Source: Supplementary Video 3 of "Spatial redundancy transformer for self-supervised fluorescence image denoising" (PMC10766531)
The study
The authors develop SRDTrans, a neural network trained on noisy recordings alone, without clean images, to remove noise from fluorescence movies. They test it on single-molecule localization microscopy and two-photon calcium imaging.

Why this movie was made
It belongs to the tests on synthetic data, where a noise-free reference exists. It does not show a live animal: two-photon calcium imaging of neural tissue was simulated with the NAOMi software, sampled at 30 Hz, and mixed Poisson–Gaussian noise was added. The simulated tissue includes neuron cell bodies (somas), neurites and dark vascular shadows. Green is displayed fluorescence intensity, a readout of simulated calcium activity; the indicator is not named. After a title card, three panels show the same field: Raw data (noisy, left), SRDTrans (network output, middle) and GT (ground truth, noise-free, right). A clock in seconds is printed below; it reads 188.18 s in the last usable frame. Scale bar 40 µm. The noise level and playback speed are not stated.

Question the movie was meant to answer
How does the network output compare with the noisy input and the noise-free reference, in structure and in brightness over time?

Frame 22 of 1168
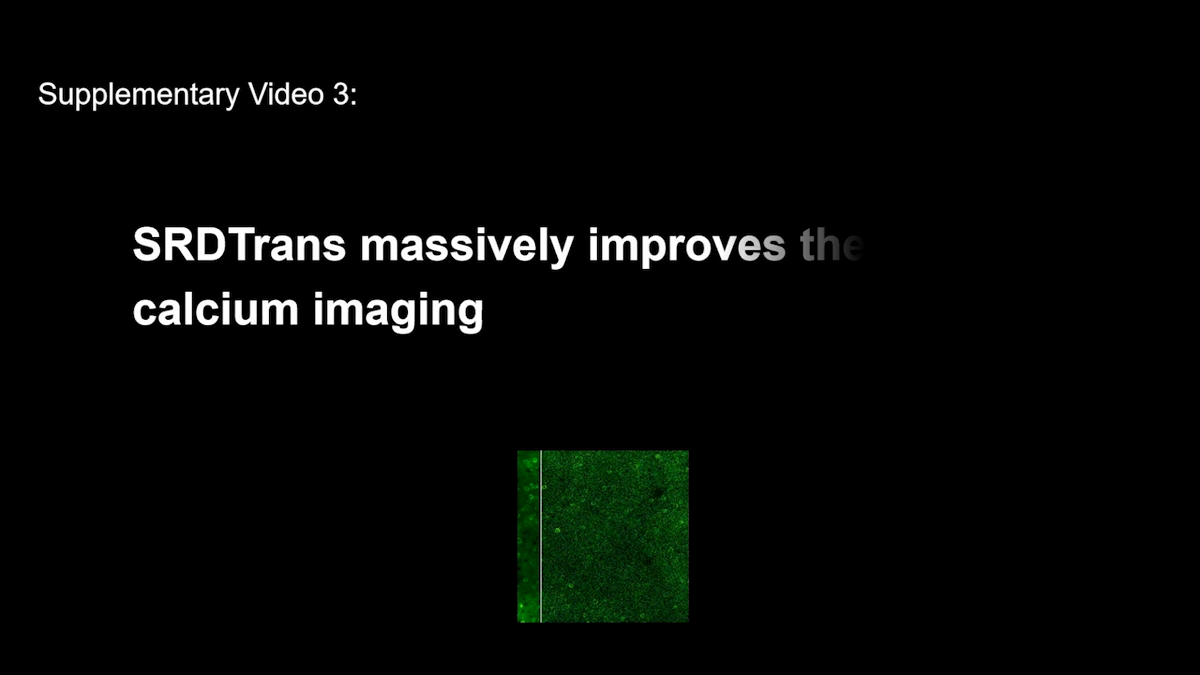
The system is a computed model of neural tissue, not a living brain: NAOMi generates neuron cell bodies, the neurites that run between them, and blood vessels that leave dark shadows. In real neurons, firing opens voltage-gated calcium channels, calcium enters, and an indicator that binds it brightens; the signal then decays over tenths of a second to seconds as calcium is pumped out and the indicator releases it. The simulation imitates this, so a soma's brightness stands for its recent activity, filtered through a slow sensor. At 30 Hz each frame collects few photons, and here mixed Poisson–Gaussian noise mimics that shortage, hiding thin neurites and small transients most easily. The test asks whether SRDTrans recovers both the anatomy and the brightness changes, judged against a noise-free reference that live tissue cannot provide.

For now the neurons' activity can't be read, because this is still the title card and no clock is running. Its small preview already shows the problem: in the grainy part only a few bright spots, probably somas, and a few dark patches, possibly vessel shadows, stand out, while the narrow strip across the dividing line is smoother, presumably denoised. A single preview cannot separate active cells from those with a bright baseline.

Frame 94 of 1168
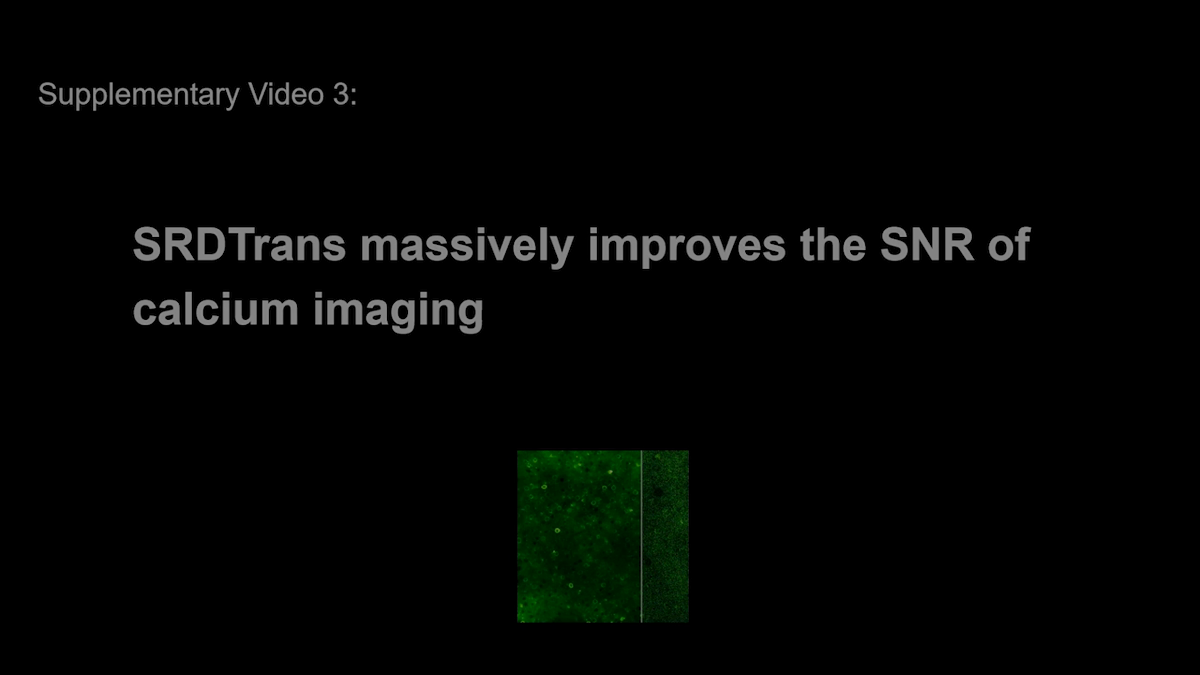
The simulated neurons are already active: the preview is a playing clip, so my earlier view that activity could not yet be read was too cautious. Different somas stand out and fade at different moments, including several in the part still left noisy, where denoising cannot be the cause. This fits cell-by-cell calcium transients, with each burst of modelled firing outlasted by its slow sensor signal. The haze between somas also rises and then partly falls while the title stays at full brightness. It rises by much the same factor in every region, about 1.4-fold in the noisy part and 1.8-fold in the denoised part, so something common to the whole field drives it: perhaps a shared neuropil signal, perhaps only a change in display scaling, and the clip cannot tell these apart. The final dimming is the card fading out, not a loss of calcium.

One soma left of centre is visible in the noisy part early on and in the same place after the divider has passed, so the network kept that cell. Many fainter somas also emerge behind the divider, but without the noise-free reference or a clock, neither their accuracy nor their kinetics can be judged.

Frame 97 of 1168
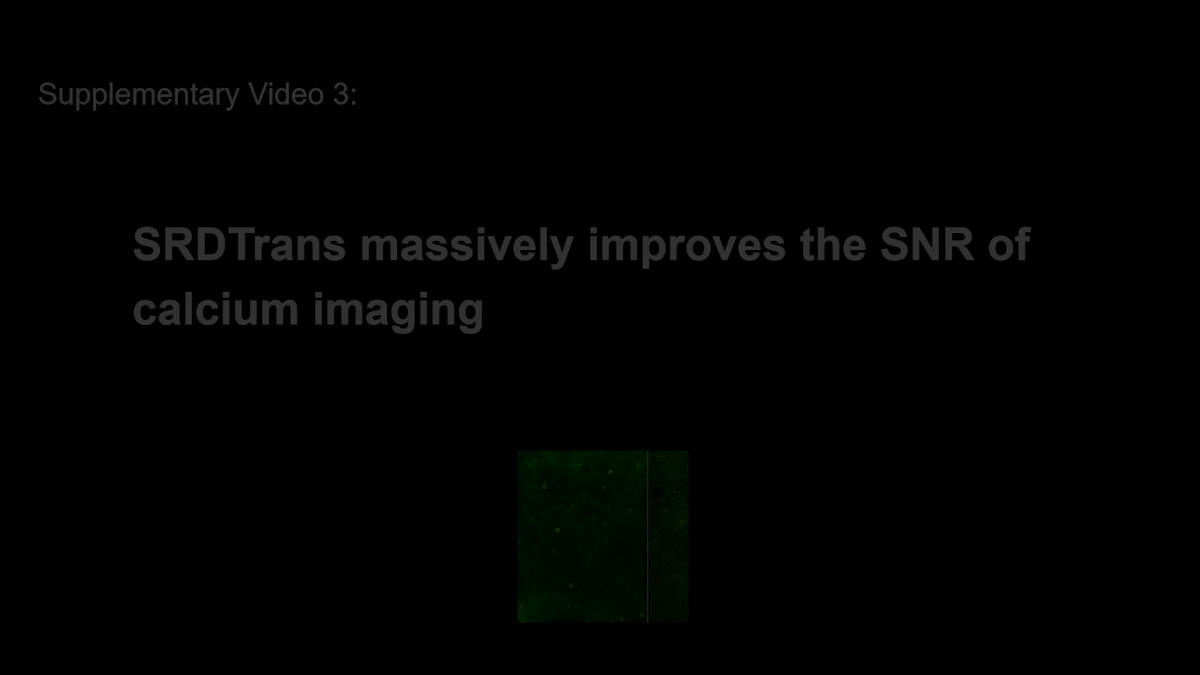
No new calcium event can be read here. The same few somas remain the brightest cells while the title and tissue dim together, so the fall is the card fading out and the modelled neurons have not gone silent. That persistence fits a slow sensor signal or a high resting brightness, and three frames of a clip with unknown playback speed cannot tell these apart.

The denoised side does show how the signal sits inside the cells: several somas, including the one left of centre, are bright rings around a darker middle. In real neurons, many calcium indicators are kept out of the nucleus, so fluorescence comes from the thin shell of cytoplasm around it; the simulation probably copies this. A ring offers fewer bright pixels than a filled disc, making it easy for photon noise to break up. Whether SRDTrans draws these rings accurately still needs the noise-free reference.

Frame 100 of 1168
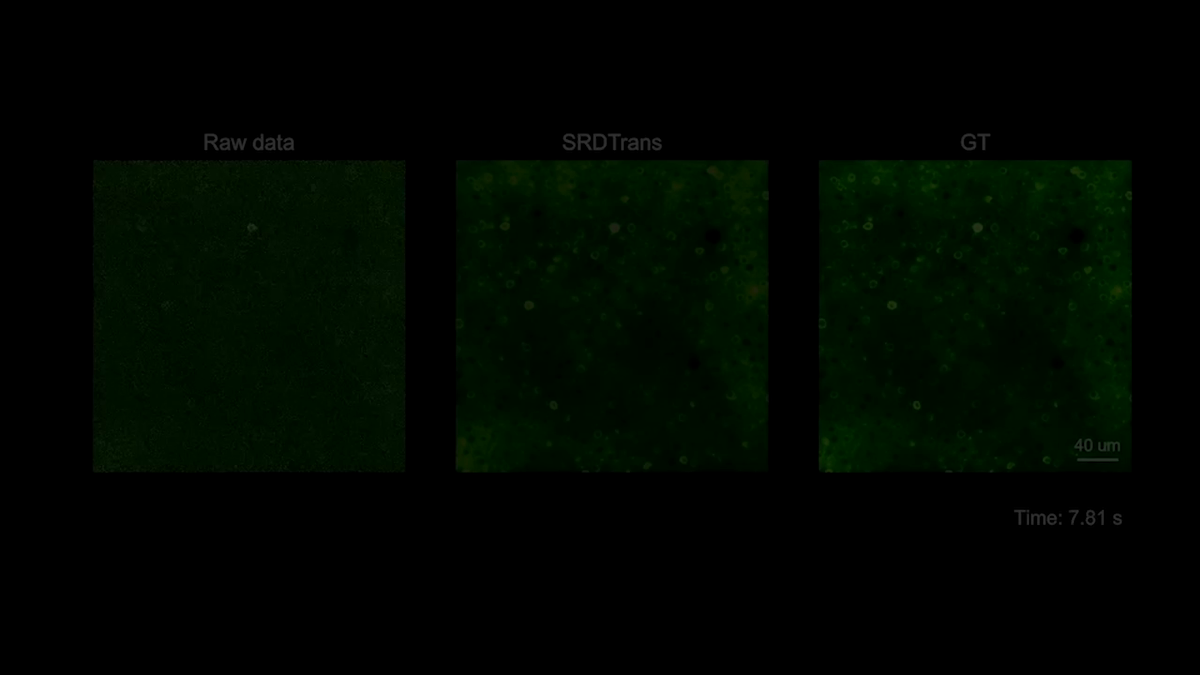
The noise-free reference now shows where the modelled calcium signal really sits. Many neurons have a bright cytoplasmic shell around a dark centre, probably a nucleus without indicator, and these rings, roughly 10 µm across by the scale bar, fit neuron somas. SRDTrans draws matching rings in the same places, including the soma left of centre noted earlier, so this answers the earlier doubt: those rings are real anatomy. The raw panel clearly keeps only the brightest soma, with a faint trace of a few others. That brightest cell looks filled in the reference, perhaps because the plane cuts it off-centre or the display saturates.

The two large dark patches also appear in the reference, fitting vessel shadows; the many smaller holes are more likely unlit nuclei or cells. SRDTrans looks somewhat dimmer, with softer fine detail. At 7.81 s, with the panels fading in, this single view tests structure but not yet firing kinetics.

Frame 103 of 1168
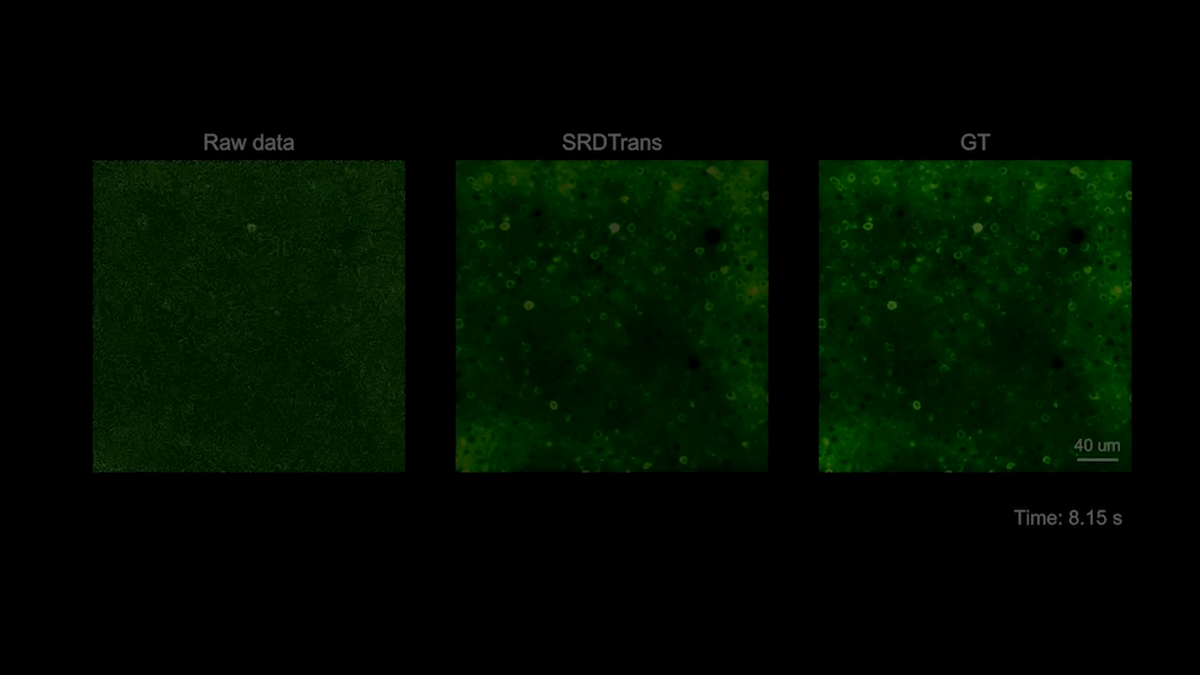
No neuron shows a clear new calcium transient in the 0.34 s from 7.81 to 8.15 s. In the reference, cell shells, haze and lettering all brighten together, so the rise is the panels fading in. The brightest soma and the one left of centre keep their rank, as expected if a slow sensor holds its signal this long, though a steady baseline would look the same.

The reference now also reveals uneven haze: neuropil, the mesh of fine processes between somas, glows toward the edges and is dim across a broad central zone where cell shells are faint too. A vessel above the plane could cause this, since blood absorbs and scatters light and casts a blurred shadow; the sharper dark patches are probably vessels crossing the plane. Weaker local activity or labelling is possible. SRDTrans reproduces this zone, so it is not a network invention, while raw noise still hides most shells.

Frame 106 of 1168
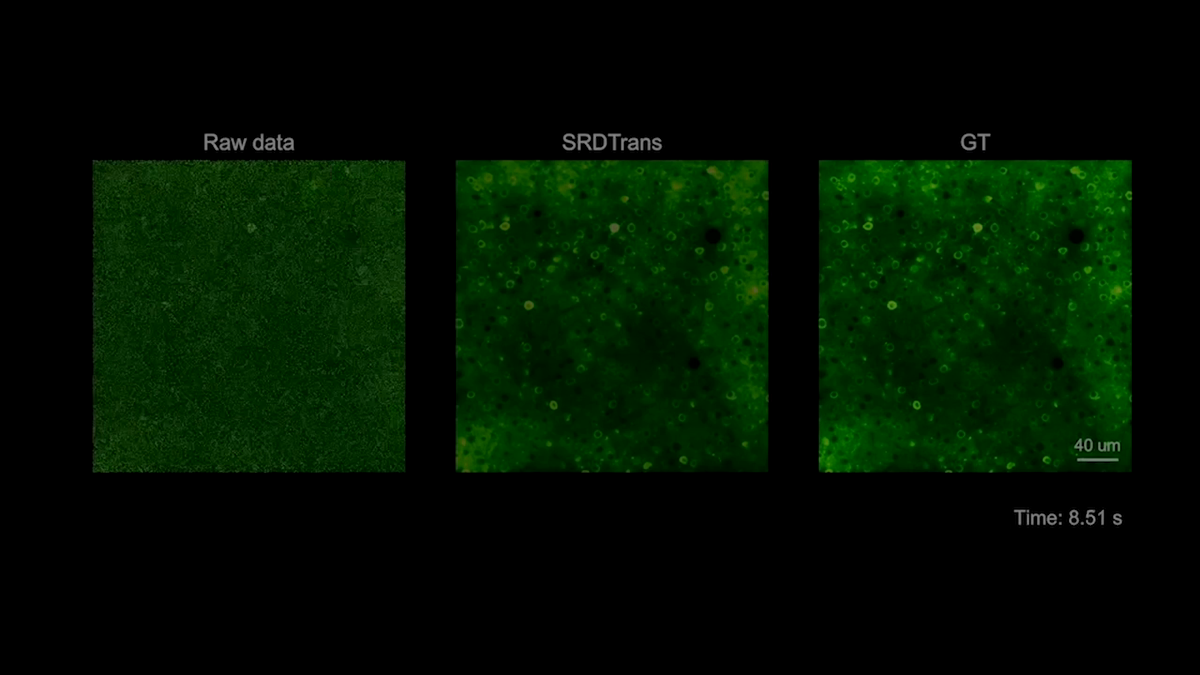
No neuron shows a convincing new calcium transient between 8.15 and 8.51 s. Somas, haze and lettering still brighten together as the panels fade in, while the brightest cells keep their rank. At 30 Hz this spans about eleven samples, enough to catch the fast rise of many indicators but often too short for the full decay, so the steady pattern fits held signal or resting brightness.

The reference now shows more of the tissue's make-up. Small bright points between somas are probably neurites cut across by the thin optical plane. Soma-sized dark spots without a clear shell sit in the glowing neuropil and are probably quiet or unlabelled cells, whose bodies displace the bright processes. Faint shells persist in the dim central zone, so cells are present there; this fits light loss under a vessel but does not exclude weak activity. SRDTrans keeps the main shells and vessel shadows, but many of the smallest points look softer.

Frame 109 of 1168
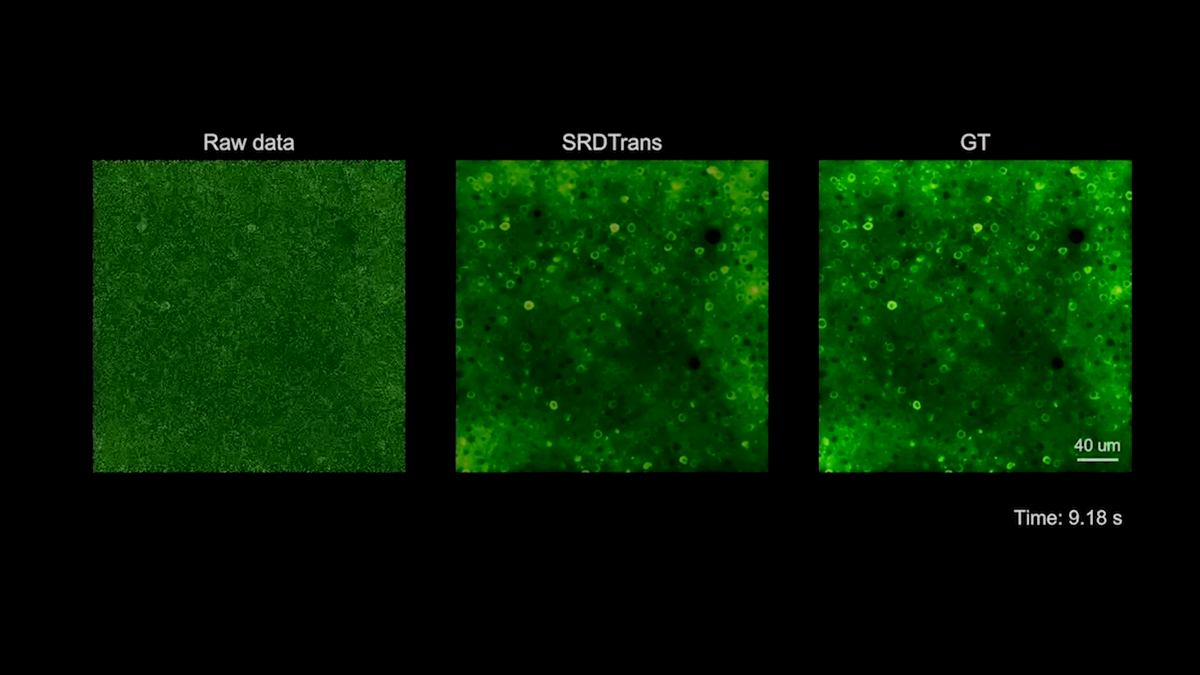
The first real calcium change is a decay. Between 8.51 and 9.18 s most cell shells and neuropil brighten with the lettering as the panels fade in, but the soma ranked brightest so far gains less. In the reference it no longer stands out above the soma left of centre, and SRDTrans shows a similar loss of lead. Allowing for the fade, its signal drops by roughly a sixth in under a second while the left-of-centre soma and the upper-left ring hold theirs. That fits a modelled burst ending while calcium is cleared and the indicator releases it, and weakens my reading of a steady pattern.

The raw panel now faintly shows three somas, all matching cells in the reference: this one, the one left of centre, and a ring near the upper left. Stronger display and chance photon counts probably explain the newcomer better than new firing, since that ring was already bright in the reference.

A thin dark streak beside the left-of-centre soma may be a capillary lying within the plane.

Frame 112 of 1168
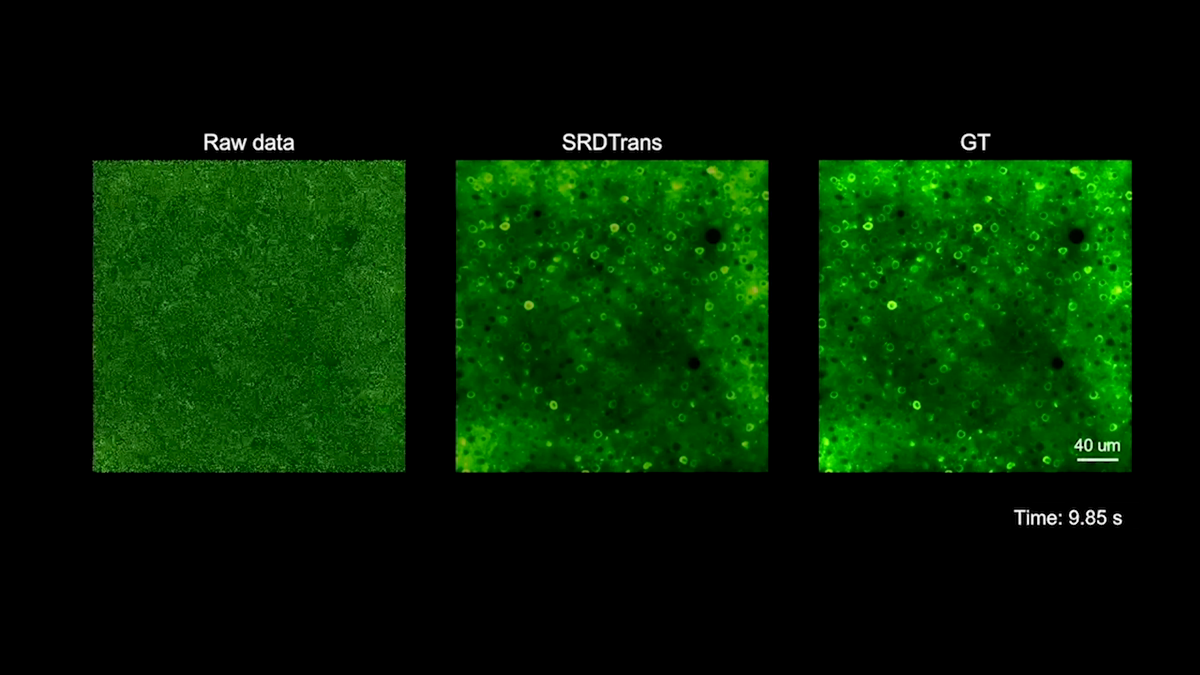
Most modelled neurons hold their calcium signal from 9.18 to 9.85 s. In the reference the same shells stay bright in the same order, with the left-of-centre soma still among the strongest, and the overall brightening follows the lettering as the fade-in ends. No new transient stands out. The formerly brightest soma has not regained its lead and now shows a small dark centre. Allowing for the fade it has dropped further while its neighbours have not, so the decay is continuing: as cytoplasmic signal falls, less blur spills over the nucleus. My earlier reading of a filled, off-centre cell now looks less likely.

The raw panel loses its three faint somas although the reference keeps them bright, so those neurons did not fall silent: photon noise, perhaps with display compression, hid them. SRDTrans keeps all three, probably because it uses neighbouring pixels and frames, where a slow calcium signal repeats and noise does not.

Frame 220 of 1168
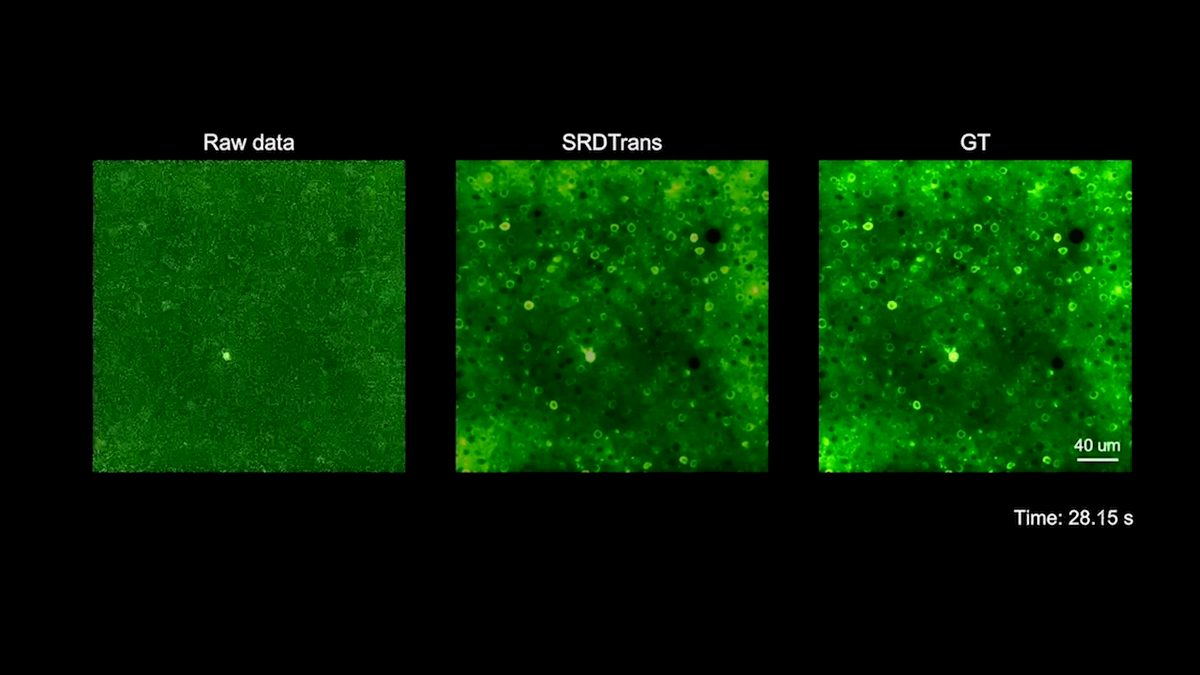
The modelled neurons are now clearly firing in separate bursts. A soma just below the centre, barely visible at 9.85 s, flares at 12.55 s along with a cell beside the upper-right vessel. By 15.88 s both have faded; other cells take brief turns, with several scattered ones lit together near 20 s, the field is quiet at 21.88 and 24.75 s, and at 28.15 s the same pair is lit again. A fall to about a tenth of peak in 3–4 s fits indicator and calcium clearance after a burst. The vessel-side cell peaks about 0.3 s before the central one the first time and 1.6 s before it the second, and each waits 15–16 s between bursts. Two cells with similar intervals would pair like this without any link, so shared drive is only a possibility.

The central neuron also lights a short process, probably a proximal dendrite sharing the calcium signal. It fires inside the dim zone, so that zone is not silent. The left-of-centre soma stays bright throughout, so high resting signal, or sustained activity, now explains it better than one slowly decaying burst.

SRDTrans matches both flares in place and time, with a softer process. Raw data shows the central soma clearly and the vessel-side cell near its peaks, but loses most of the process.

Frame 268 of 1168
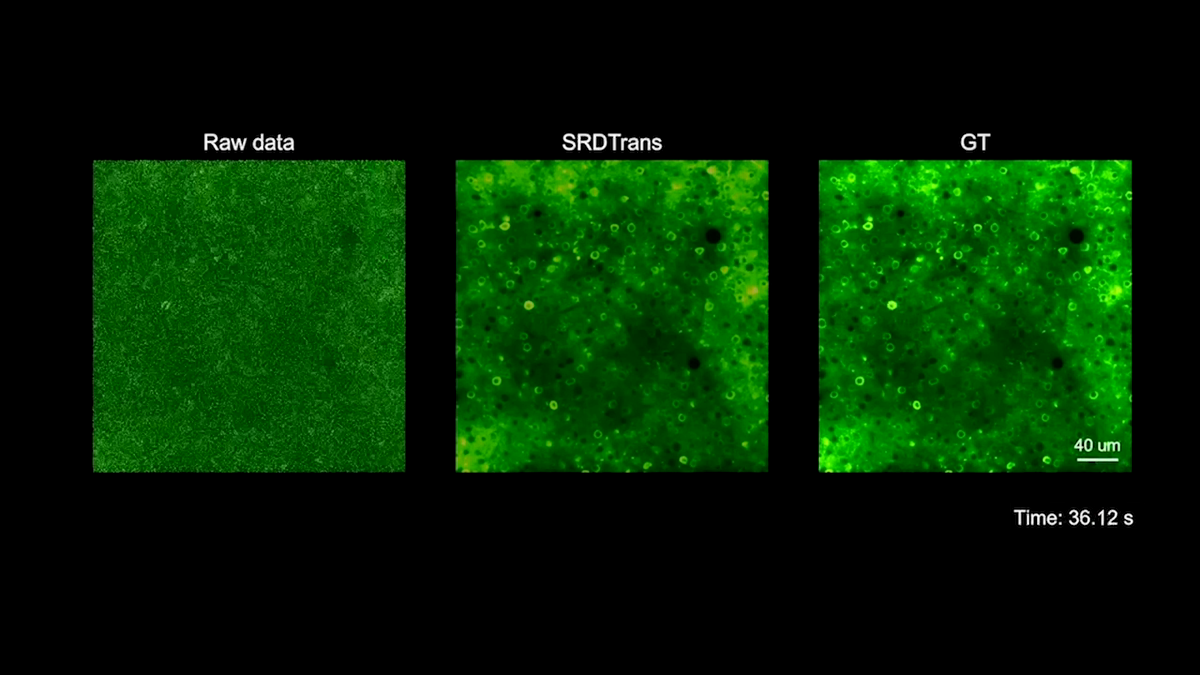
The modelled neurons pass through separate, asynchronous calcium bursts, then fall quieter. In the reference, the central soma is still bright at 29.42 s, fades sharply by 30.78 s and is near baseline by 33.48 s, while its process stays faintly lit a little longer. Its partner by the upper-right vessel has already dimmed by 29.42 s, which weakens my suggestion of linked activity.

A soma beside the lower-right vessel rises between 29.42 and 30.78 s, is near its peak at 32.12 s and has fallen to about half by 33.48 s, again fitting a burst followed by calcium clearance and indicator release. A blurred glow about 80 µm above it, strongest near 31.3 s and faint by 32 s, is probably a neuron outside the focal plane. At 36.12 s a ring at lower left has newly brightened, while the left-of-centre soma remains steady, supporting high resting signal or sustained activity.

SRDTrans follows the large flares and shows the new ring. Raw data catches the large flares but hides that ring.

